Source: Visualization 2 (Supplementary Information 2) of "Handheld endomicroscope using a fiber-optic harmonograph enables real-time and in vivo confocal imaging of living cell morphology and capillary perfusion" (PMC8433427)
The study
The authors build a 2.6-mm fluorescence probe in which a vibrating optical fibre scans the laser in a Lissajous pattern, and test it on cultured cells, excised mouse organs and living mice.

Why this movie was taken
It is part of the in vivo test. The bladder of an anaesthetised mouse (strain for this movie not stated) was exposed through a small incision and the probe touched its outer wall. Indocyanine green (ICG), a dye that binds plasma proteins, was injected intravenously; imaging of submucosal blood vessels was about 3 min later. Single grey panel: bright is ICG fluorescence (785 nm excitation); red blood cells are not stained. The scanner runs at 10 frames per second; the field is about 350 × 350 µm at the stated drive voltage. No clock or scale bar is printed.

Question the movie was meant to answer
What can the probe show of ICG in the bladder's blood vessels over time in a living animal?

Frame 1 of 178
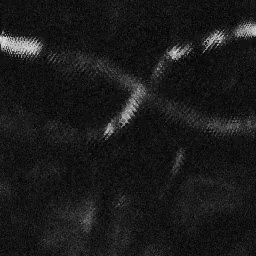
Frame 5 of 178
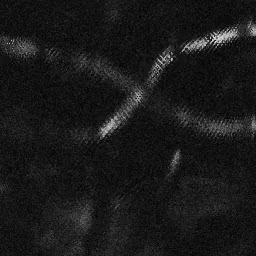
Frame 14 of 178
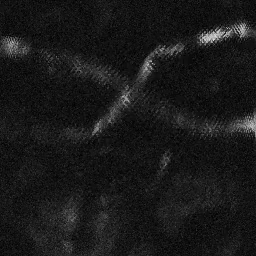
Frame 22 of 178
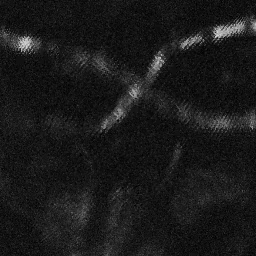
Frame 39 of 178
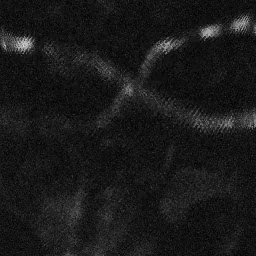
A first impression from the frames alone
A fixed narrow dark gap with a lasting brightness step across it in a vessel that is still flowing. Seen: a dark break roughly 10 µm wide persists from first to last frame and travels with the tissue through every slide. The plasma is brightest right against it on the upstream side and clearly dimmer on the other, while patterns still pass outward beyond it. Moving red-cell gaps should be gone within a frame or two, so this is a structure. An unstained strand lying over the vessel is the simplest cause, because a similar thin strip breaks a dim vessel about 100 µm away. A strand alone explains the break but not the brightness step, which needs a depth change or a real change in plasma content. Inference: other options are a local constriction, a pericyte or smooth-muscle cuff, an adherent leukocyte, or a bifurcation where plasma and cells part.

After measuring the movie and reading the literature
Dark break in bladder vessel probably a shadow
In one recording, a small dark break in a flowing bladder vessel is most likely an undyed tissue strand crossing it, because a second vessel and the tissue below are cut along much the same course, while the brightness difference across the break shrinks as the probe shifts.

This concerns one gap in one vessel of one movie. What would settle it, a depth stack with labels for muscle, collagen or nerve, does not exist; cause and mechanism are therefore inferred.

The break is real. After registration it is a local minimum in 178 of 178 frames, 6-8 px wide, much longer-lived than a passing red-cell gap, and it moves with the tissue. Its size lies somewhere between about 4 and 11 µm, since Fig. 8 gives 20 µm in the panel and 35 µm in the caption for its bar.

Averages reveal more than single frames. About 76 px below, a dim limb is cut by a second notch, in 44 of 44 four-frame means, although the same test scores 0, 13 and 8 of 44 elsewhere. Below it a dark line continues through faint tissue, ranked first in four of six averages and in the top 2% in the rest. A constriction, cuff or stuck leukocyte would mark one vessel only; one undyed strand would explain all three marks. The mouse bladder wall has muscle layers and collagen outside the suburothelial capillaries, and the probe touched the outer wall. Several facts weaken this: the dark space between the limbs shows no consistent dip, the course bends, an earlier preset trace missed the lower line, and the shared drift of the notches (r = 0.95) falls to 0.36-0.49 once the slow trend is removed. I put the strand at about 75%.

The brightness step is seen in 176 of 178 frames but is not constant: its ratio falls from 4.3 to 2.3 at a probe slide and to 1.3 at the end. Field position alone does not explain it, since at matched positions the ratio still falls from 4.8 to 2.2 to 1.5. At the slide the dim flank rises 2.5-fold, a lower branch 3.7-fold, another vessel 1.5-fold, and lower tissue not at all (0.96), as an uneven change of focus or tilt would give; depth is nevertheless inferred. The same vessel farther along rises only 1.36-fold, which requires it to be inclined. A dim wedge beside the gap may be a deeper branch. 'Upstream' and flow past the gap are not established.

No other movie clearly repeats it (0 of 3; MOESM3 is ambiguous). Fig. 8b prints the break without comment. Dark unlabelled structures against dye are a known image principle. Verdict: a real break, probably ordinary overlap plus focus, useful mainly as a warning against reading it as narrowing.

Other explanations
(a) Constriction, pericyte or muscle cuff on this vessel: for, a fixed narrow gap in one place; against, the aligned notch and line elsewhere, which it would leave to coincidence; about 8%. (b) Adherent leukocyte: for, could stay about 18 s at 10 frames/s; against, same; about 3%. (c) Two vessel ends or a branch at another depth that abut: for, a dim wedge just right of the gap and the step; against, the aligned notch; about 12% as sole cause of the gap, and it may add to the step. (d) Scan stitching or fixed-pattern artefact: the gap's raw x ranges from 23 to 81 px, so a stationary pattern is excluded; under 1%. (e) Field-position shading as the cause of the step: rejected as sole cause by the matched-position comparison, although both flanks do brighten away from the edge (rho 0.41 and 0.54) and within frames 151-178 the ratio falls with raw x (rho -0.64). (f) A lasting plasma or cell partition: the one-frame change at a slide argues against it but does not exclude a partial contribution; about 3%.

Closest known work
PMC8433427 (source, opened): same recording, gap printed but not described. PMC5112504 (opened, passages): nearest in tissue; two-photon imaging of the living mouse bladder wall from adventitia to urothelium, showing detrusor layers, collagen and suburothelial capillaries; same anatomy, no shadowed vessel gap in the passages read. PMC10570379 (opened, passages): nearest in principle; unlabelled structures appear dark against dye-filled fluid in confocal and two-photon images of brain; there the dye is in the tissue fluid, here mainly in vessels. PMC7254351 (abstract only): shadows below superficial vessels in OCT angiography. PMC10503221, PMC7201096, PMC5705208 (abstracts only): capillary narrowing in other organs, the rival. What is left as new: nothing beyond one unremarked example.

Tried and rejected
Lagged left/right correlation for flow direction: |r| at most 0.14, uninformative because flow is undersampled. Tracing the strand between the limbs: too dark. A first preset path missed the lower line; the later search, run with free slope, found it, so that result came on the second attempt. Patch tracking to see whether the strand slides over the vessel: inconsistent. Using the notches' shared drift as strong proof: withdrawn after detrending. Field position as the sole cause of the step: rejected.

